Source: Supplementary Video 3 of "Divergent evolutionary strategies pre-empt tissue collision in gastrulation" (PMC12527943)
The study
The authors compare gastrulation across fly species and use live imaging with genetic, optogenetic and mechanical perturbation to ask what the cephalic furrow, a transient epithelial fold at the head–trunk boundary of Drosophila melanogaster, does during development.

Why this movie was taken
Earlier work showed that the cephalic furrow depends on overlapping expression of the genes buttonhead (btd) and even-skipped (eve). Four living Drosophila embryos are shown as lateral surface projections: control (top left), eve1KO (top right; engineered to lack only the first eve stripe), btdAX (bottom left; labelled btdAX3 in the frames) and eveR13 (bottom right; eve mutant). All express Gap43-mCherry, which outlines cell membranes (greyscale). Two-photon microscopy; one shared clock, about 90 s per frame, from -4:30 to 39:00 min:sec relative to gastrulation onset. Scale bars 30 µm. Coloured arrows may appear: white, posterior midgut invagination; yellow, cephalic furrow; magenta, another feature the authors point out.

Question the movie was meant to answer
How does the shape of the embryo surface change over time in each genotype, and where and when do the genotypes look alike or differ?

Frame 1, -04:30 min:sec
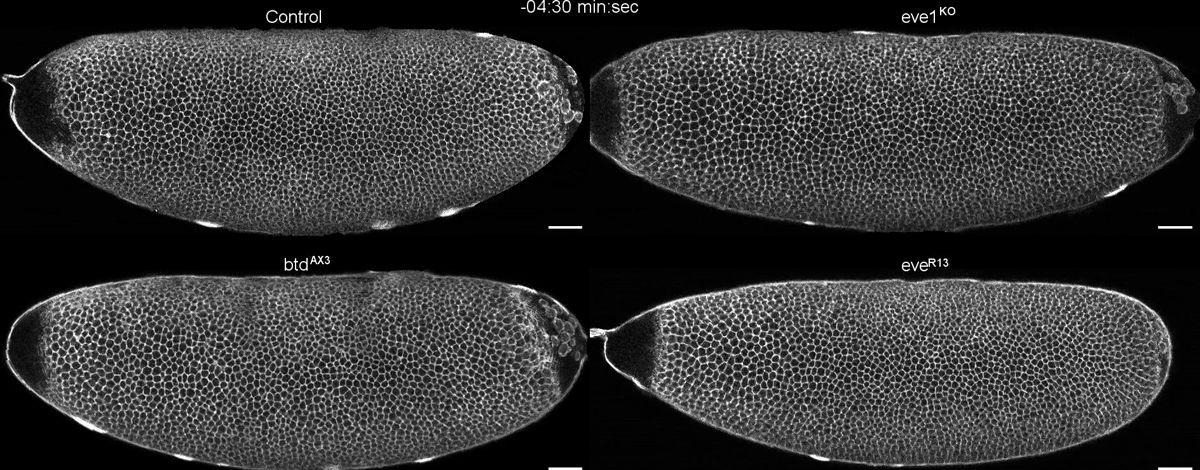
Each embryo is a single-layered epithelium of roughly 6,000 cells wrapped around yolk and confined by the rigid vitelline envelope, with head to the left and dorsal up. Normally, as cellularization ends, gastrulation moves several regions almost at once: ventral mesoderm invaginates, the posterior midgut folds inward, the germband extends by cell intercalation, and mitotic domains round up and divide in the head. At the head–trunk boundary, the overlap of Btd with the first Eve stripe specifies a narrow band of cells that shorten and lead the cephalic furrow inward. The three mutants remove this overlap differently: eve1KO loses only stripe 1, btdAX loses the head-side input, and eveR13 loses Eve throughout the trunk, which is known also to weaken germband extension. The comparison therefore asks what the surface does when neighbouring tissues move without this fold.

At -4:30 all four embryos are still in the late blastoderm state, probably finishing cellularization. Gap43-mCherry outlines a continuous sheet of small, closely packed polygonal cells with no clear fold in any genotype. In the control, cell outlines blur over a short stretch of mid-flank at the future furrow site, perhaps the first leading cells leaving the surface plane, and btdAX has only faint dorsal smudges. Rounded pole cells, the germline precursors, still sit at the posterior pole, clearly in all but eveR13, where they are probably out of view. Any patterning difference has barely begun to show in shape.

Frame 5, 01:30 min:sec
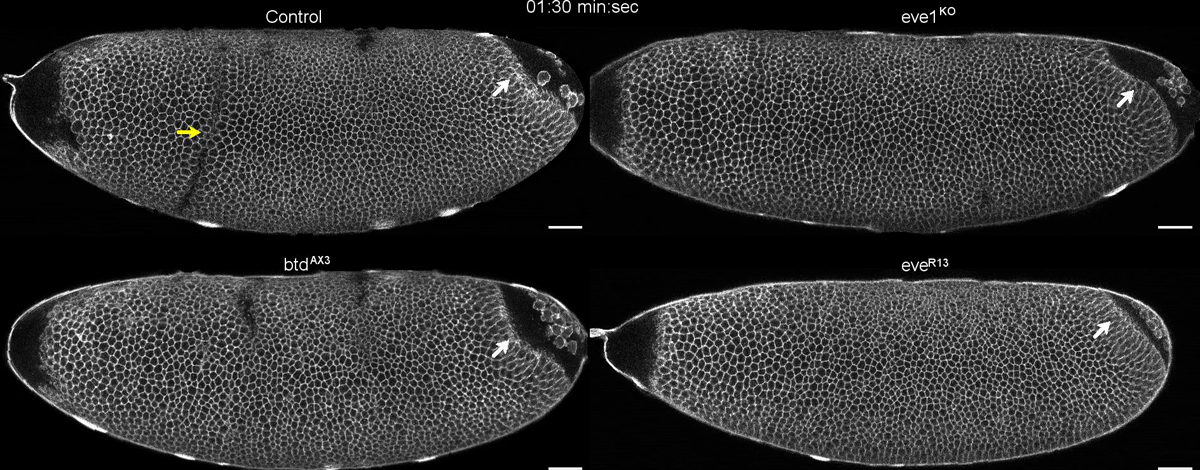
The control begins folding at its head–trunk boundary while the posterior midgut begins to invaginate in all four embryos. In the control, a faint line, clearest ventrolaterally just before gastrulation onset, becomes a narrow groove running up the flank by 1:30. It marks a thin row of cells sinking out of the surface layer, and no comparable continuous groove forms in any mutant, as expected if Btd–Eve overlap programmes the furrow.

At the posterior end, the midgut plate flattens, tilts dorsally and carries the pole cells with it. Neighbouring cells lengthen toward it, suggesting they are being pulled. In other work, Fog signalling drives apical myosin constriction here under terminal patterning, independently of Btd and Eve, which fits its similar onset in every genotype. Pole cells now appear in eveR13, supporting the earlier guess that they were out of view.

btdAX deepens two short dorsal grooves from about -3:00, one near the head–trunk boundary and one in mid-trunk. The control has dorsal patches at similar places, the front one behind its furrow, so these are probably the anterior and posterior transverse furrows (landmarks in PMC4636290) starting without the cephalic furrow. btdAX's front groove lies close enough to the boundary to leave its identity uncertain.

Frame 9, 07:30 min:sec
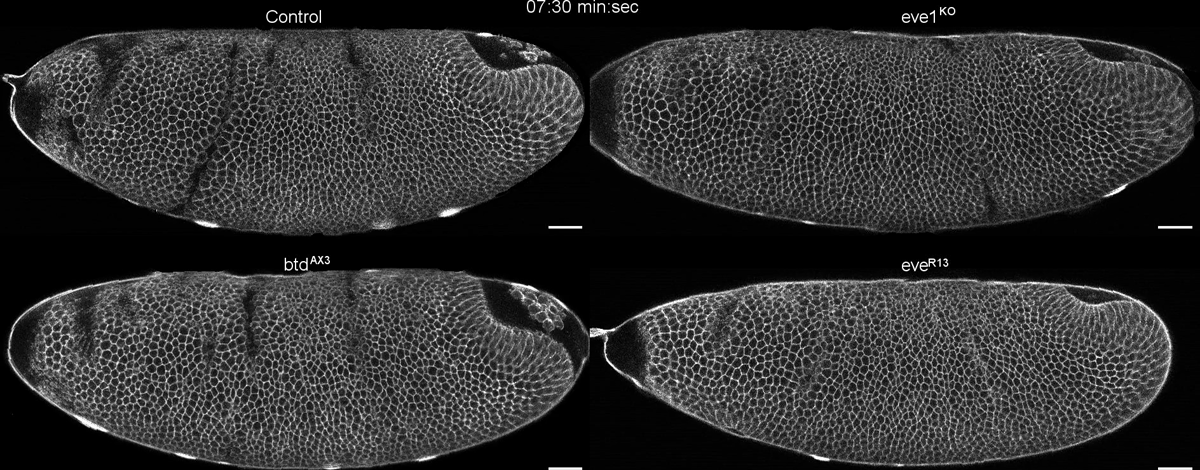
The control's cephalic furrow is now taking in tissue: its groove becomes wider and darker along the flank, most strongly ventrolaterally, with neighbouring cells curving toward the cleft. The leading cells are probably shortening and drawing their neighbours inward, though their depth is not visible here. No mutant forms an equivalent continuous furrow.

In all four embryos the posterior midgut plate swings onto the dorsal side and trunk cells extend round the posterior pole. This probably combines midgut invagination with early germband extension; btdAX's plate remains more tilted.

Other folds emerge. Control and btdAX lengthen their dorsal grooves, probably the transverse furrows; btdAX's front one now reaches the upper flank. eve1KO deepens a slanting ventrolateral trunk groove that was just visible at 1:30, with a fainter counterpart in eveR13. Head depressions appear in the control and btdAX, and faintly in eveR13, but not yet clearly in eve1KO. Faint dark patches near the head–trunk boundary in each mutant could be early buckling; btdAX's lies just in front of its dorsal groove.

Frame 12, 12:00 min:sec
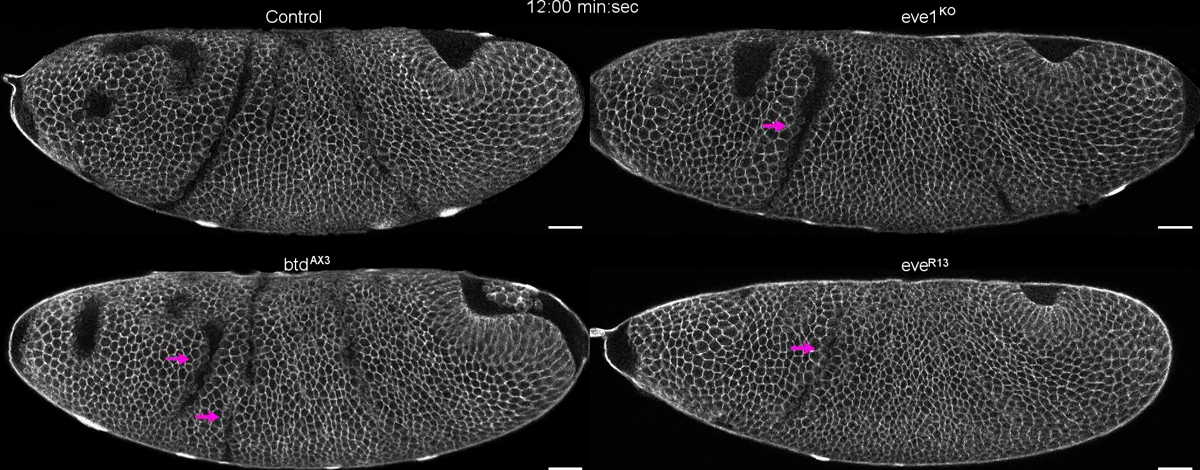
The mutants now fold at the head–trunk boundary without the normal furrow programme, but later and less uniformly than the control. btdAX's dent becomes a pit by 9:00 and a slanting fold by 12:00, with a second short fold farther back on the ventral flank (magenta arrows); both are separate from its older dorsal groove. eveR13 forms a shallow groove by about 10:30. eve1KO shows only faint dents until 10:30, then a long groove opens within about 90 seconds. The control's established furrow remains one continuous cleft.

This late onset, abrupt in eve1KO, fits buckling under compression. Head cells next to the mutant folds look larger and rounder, probably entering mitosis and spreading, while the extending germband may push from the trunk. In other work, blocking either mitosis in btd mutants or germband extension in btd and eve mutants prevents these ectopic folds (PMC12527948). Stress is not measured here.

Posteriorly, the midgut opening narrows and shifts headward in control, eve1KO and eveR13, carrying pole cells out of view in the control; cells around its rim are elongated. btdAX lags, its pole cells still exposed. In control and btdAX, the rear dorsal groove stretches obliquely down the trunk; the control also has a ventrolateral trunk groove, so that fold is not mutant-specific.

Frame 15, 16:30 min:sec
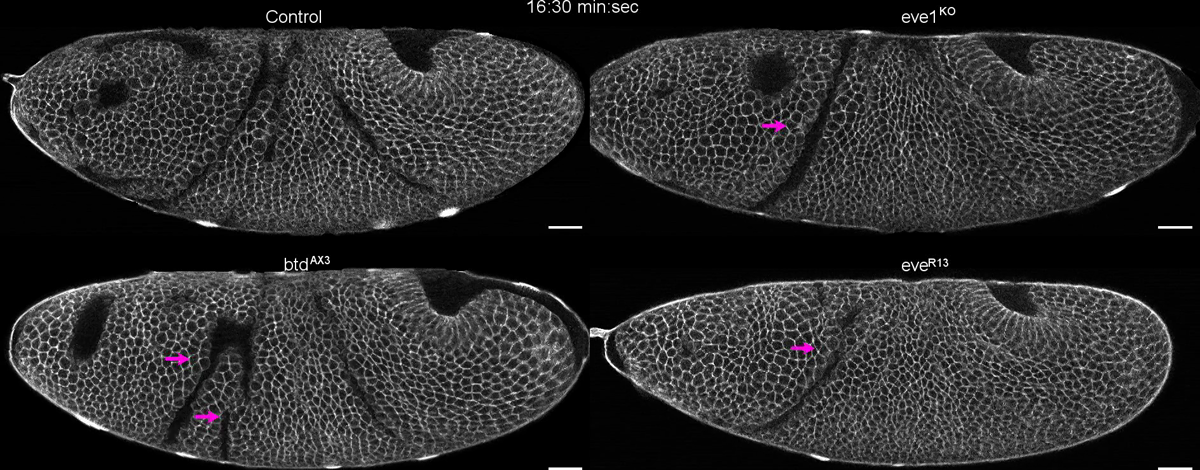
The mutants' head–trunk folds are growing, consistent with continuing compression at an unreinforced boundary. eve1KO's fold lengthens until it spans much of the flank and reaches the dorsal side by 15:00. eveR13's stays shallower but becomes a longer, slanting groove. In btdAX, the front fold joins the older dorsal groove across a broad sunken patch, leaving a wedge of large cells between them; the short ventral fold stays separate.

The control does something similar on a smaller scale. The dorsal groove behind its furrow lengthens down the flank from 12:00 and meets the furrow dorsally by 16:30, isolating a strip of cells that enlarge and round up, probably entering mitosis. A forked fold around large cells is therefore not unique to btdAX.

The trunk also folds: in control and btdAX, the rear dorsal groove extends into a long oblique groove between the mid-trunk and the tissue advancing with the midgut, where cells line up in curved rows. Tissue flow probably stretches and deepens this probable posterior transverse fold. Its ventral part fades in eve1KO and it never matures in eveR13, so it does not simply track loss of the cephalic furrow.

The midgut opening moves headward in every genotype, and btdAX largely catches up, losing its pole cells from view.

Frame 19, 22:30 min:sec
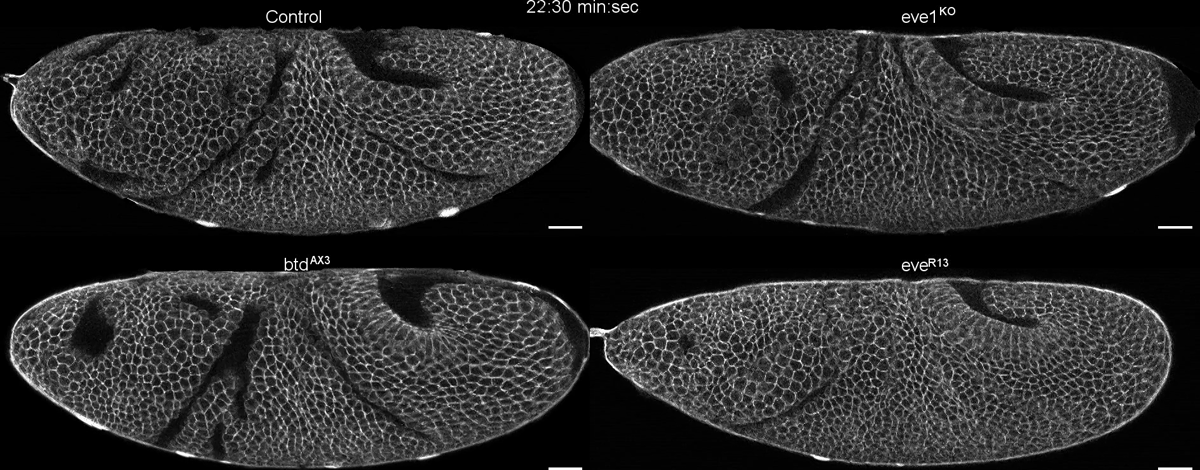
The mutants' head–trunk folds now diverge, and this variability fits passive buckling better than a programmed invagination. eveR13's groove loses its dorsal half after 18:00, leaving a shallow ventrolateral remnant where cells have returned to the surface. eve1KO's fold persists but narrows in its upper part. In btdAX the front fold and old dorsal groove share one broad dorsal cleft as the upper end of the wedge between them dims and sinks from view, while most of its large cells stay at the surface. The control's furrow stays continuous; its dorsal part narrows as rounded cells line the strip between it and the groove behind.

Many head cells in control and eve1KO are smaller by now, consistent with daughters of recent divisions, while a patch on the side of the head dims beneath rounded cells, probably another mitotic domain. As mitotic expansion ends, compression may ease, and eveR13's weaker germband extension may further reduce it.

The control's trunk groove flattens dorsally and retreats ventrally, while btdAX keeps its groove. In control, eve1KO and eveR13, the midgut opening draws out into a backward-pointing slit, probably as germband and flank shear past each other; btdAX lags. Rounded, probably mitotic cells line the control's slit.

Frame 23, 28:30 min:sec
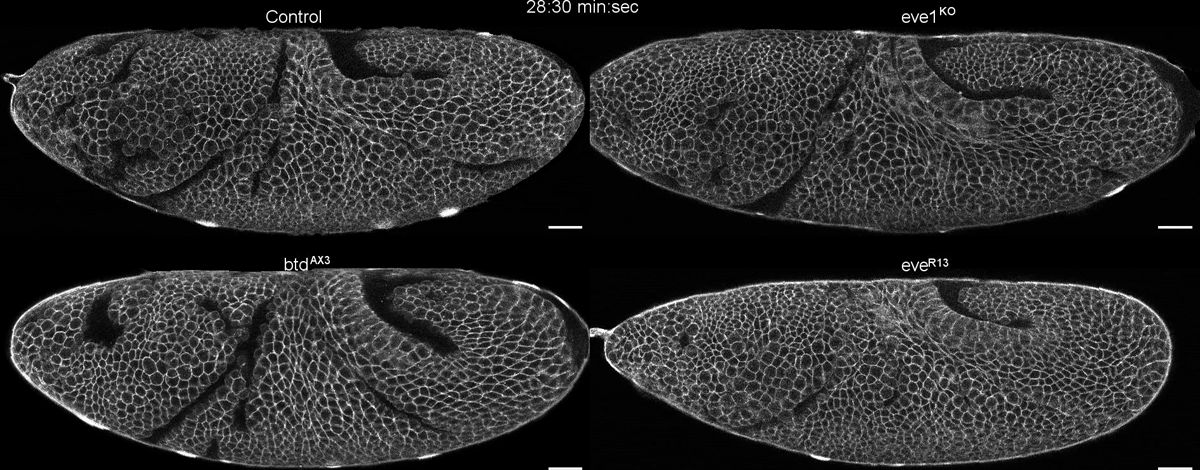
The head–trunk folds narrow at the surface in all four genotypes. The control's furrow loses continuity on the mid-flank, leaving separate dorsal and ventrolateral clefts. eve1KO's fold still crosses the flank, thin dorsally and wide ventrally. In btdAX the dorsal cleft loses about a quarter of its area between 25:30 and 28:30, and rounded cells appear at the fork, so some sunken tissue is returning there. eveR13 keeps only its shallow ventrolateral remnant, and a short second slit has appeared behind it.

Thinning can reflect unfolding as compression eases, or simply the lips of a fold pressing together, because a surface view does not show depth. Head cells are now mostly small in eve1KO, while larger, rounded cells spread across the control's trunk, suggesting that mitosis has moved there.

btdAX's trunk groove closes from the dorsal side to a thin line, and its midgut opening lengthens into a slit lined by broad, rounded cells. The ventral remnant of the control's trunk groove now runs lengthwise along the posterior flank. In eve1KO and eveR13, stretched cells form an arc in front of the advancing germband; these are probably amnioserosa, which elongates by cell shape change and is confined into a horseshoe by the germband (PMC11234378).

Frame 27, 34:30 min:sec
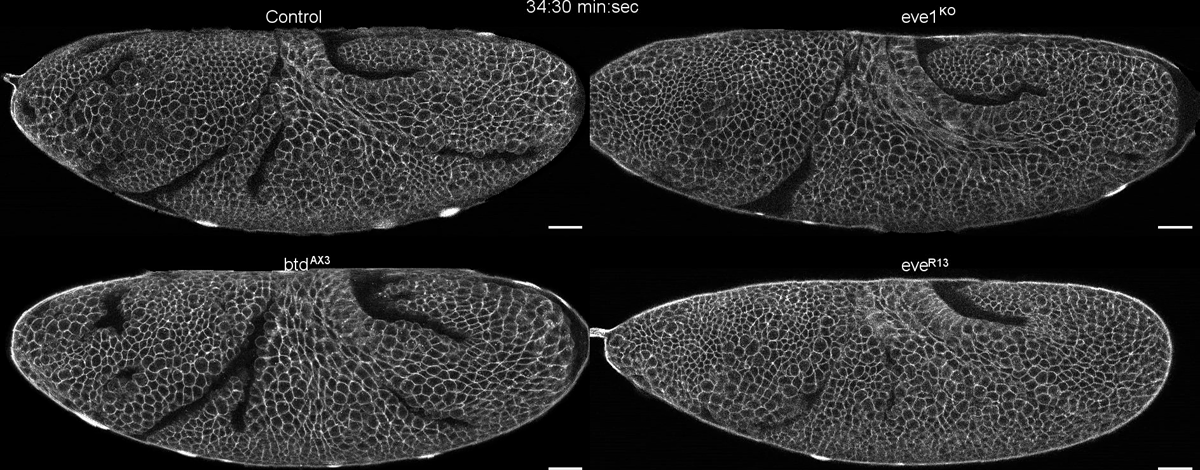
The head–trunk folds close dorsally but widen ventrolaterally, so they do not simply unfold. The dorsal clefts of the control and eve1KO shrink to about half their area, while their ventrolateral clefts grow. btdAX's dorsal cleft narrows only slightly and its fork persists; the small ventral fold behind it fades. eveR13's remnant blurs but still shows a dark notch. Compression may be easing dorsally while ventrolateral tissue is pulled apart or held folded by something else.

The groove behind the control's furrow lengthens and opens to more than twice its area, so local folding has not stopped even where the programmed furrow formed. In other work most wild-type embryos also form a small extra fold, usually behind the furrow (PMC12527948). The slit behind eveR13's remnant lengthens in broken pieces and may be similar.

The mitotic wave probably continues through the trunk: control trunk cells become smaller, consistent with daughters, while btdAX cells beside the fold and along the lateral rim of the midgut slit round up. Those rim cells are probably dorsal ectoderm, since amnioserosa does not divide as it elongates. In eve1KO, spindle-shaped cells in curved rows around the slit's head-side bend are probably amnioserosa, lengthening and aligning between flank and germband.

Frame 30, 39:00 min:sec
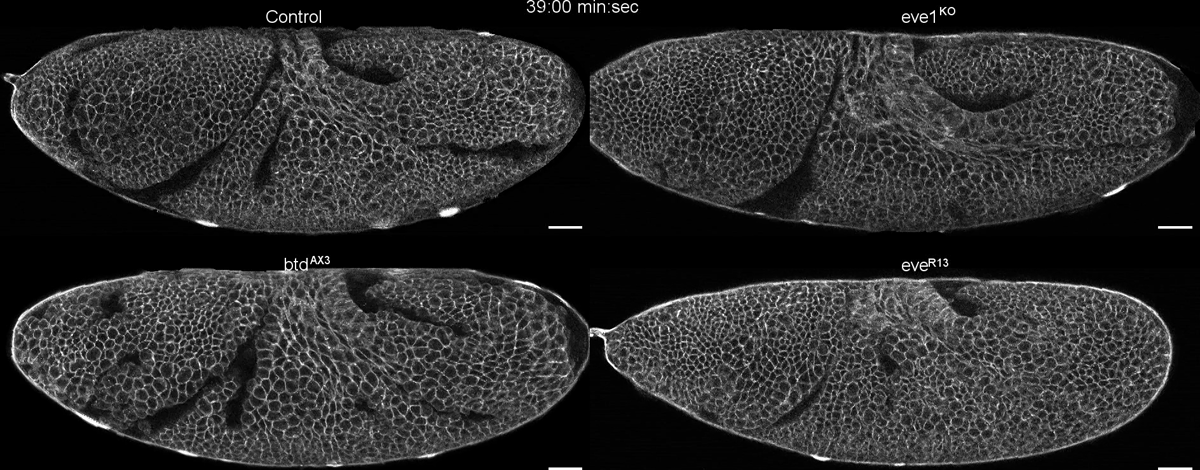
Unfolding does not finish at the head–trunk boundary: ventral parts of the folds reopen in this last interval. The control's ventrolateral cleft gains about half in area and a thin seam again links it to the dorsal cleft, with the groove behind still open. eve1KO's ventral cleft grows by about a third below a thin seam across the flank. eveR13's ventrolateral remnant sharpens into a dark groove. In btdAX, the dorsal stem closes further and rounded cells and dim, sunken tissue reappear at the fork, while its front ventral branch widens. Later trunk divisions or continued germband movement might reload these sites, or their lips may be parting; depth is not visible.

The midgut openings shorten, most in eveR13, where a slit becomes a small hole, and least in eve1KO, as the gut primordium probably finishes internalizing. The stretched cells at their head-side bend, probably amnioserosa, spread and lose sharp outlines, especially in eve1KO and eveR13.

The trunk keeps folding too. The control's lengthwise groove, left from its oblique trunk groove, deepens along the posterior flank, eve1KO gains a fine line toward the posterior pole, and eveR13's slit behind the head–trunk remnant deepens into a pit. Shear between the two limbs of the extended germband or local mitotic rounding may contribute.

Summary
Gastrulation folds a single-layered epithelium inside a rigid shell, so invaginating, extending and dividing tissues compete for space. All four embryos start almost smooth at -4:30. By 1:30 the control's head–trunk cells begin the cephalic furrow, expected from Btd–Eve overlap, and the posterior midgut begins invaginating in every genotype. By 7:30 the control has a continuous furrow. The mutants have only faint head–trunk patches, apart from btdAX's short dorsal groove, probably the anterior transverse furrow.

Between about 9:00 and 12:00 the mutants fold at the boundary, btdAX first and eve1KO last, beside enlarged, probably mitotic head cells and ahead of the extending germband. By 16:30 eve1KO has one long fold, eveR13 a shallower groove, and btdAX a front fold joined to its older dorsal groove plus a separate short ventral fold. This late, variable folding fits buckling, though forces were not measured here; in other work it requires both mitotic domains and germband extension (PMC12527948).

From 18:00 folds narrow unevenly, mostly dorsally, while smaller cells, probably daughters of divisions, spread. After 28:30 the ventrolateral clefts of control and eve1KO widen again. The midgut opening moves headward, elongates and then shortens. At 39:00 every genotype retains some head–trunk folding.

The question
The movie answers partly. Descriptively it is clear: genotypes look nearly alike at -4:30 and share midgut invagination and germband advance, with btdAX lagging. They differ most at 7:30, when only the control has a continuous cephalic furrow. By 16:30 all are folded at the head–trunk boundary, but mutant folds arise about ten minutes later: long in eve1KO, multiple in btdAX, shallow in eveR13. Frames at 28:30 and 39:00 show incomplete, genotype-dependent closing, with ventral reopening. Thus losing the furrow programme delays and alters folding without abolishing it. One embryo per genotype cannot separate genotype from individual variation, and surface views show neither fold depth nor the forces responsible.

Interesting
1. The control and btdAX both form a fork around large, rounded cells by 16:30: a boundary fold meets the dorsal groove behind it. The fork is therefore not specific to btdAX, though larger there. A mitotic patch between two folds may hold the surface up. Confidence: high for the fork in both, low for cause. Since btd–stg double mutants are known to suppress ectopic folds (PMC12527948), a sharper test is to block division only in the patch between the two grooves.

2. The head sinks into pits that appear between about 7:30 and 10:30. btdAX's is largest and is still present at 39:00; eve1KO's peaks near 13:30 and is almost gone by 28:30; eveR13's is small. The control has smaller pits, so they need no mutation, but missing the furrow may enlarge them. The largest pits in btdAX and eve1KO lie in different places and may not be the same structure. Confidence: high for timing, low for cause. Test with cross-sections, myosin imaging and cauterization to block germband extension.

3. The oblique trunk groove, which grows from the rear dorsal groove, deepens in control and btdAX, but fades in eve1KO and stays weak in eveR13. Eve-dependent trunk patterning or flow may stabilize it, although eve1KO should lose only stripe 1. Confidence: low, with single embryos. Test by mapping tissue flow and groove depth in many embryos, including intercalation mutants.

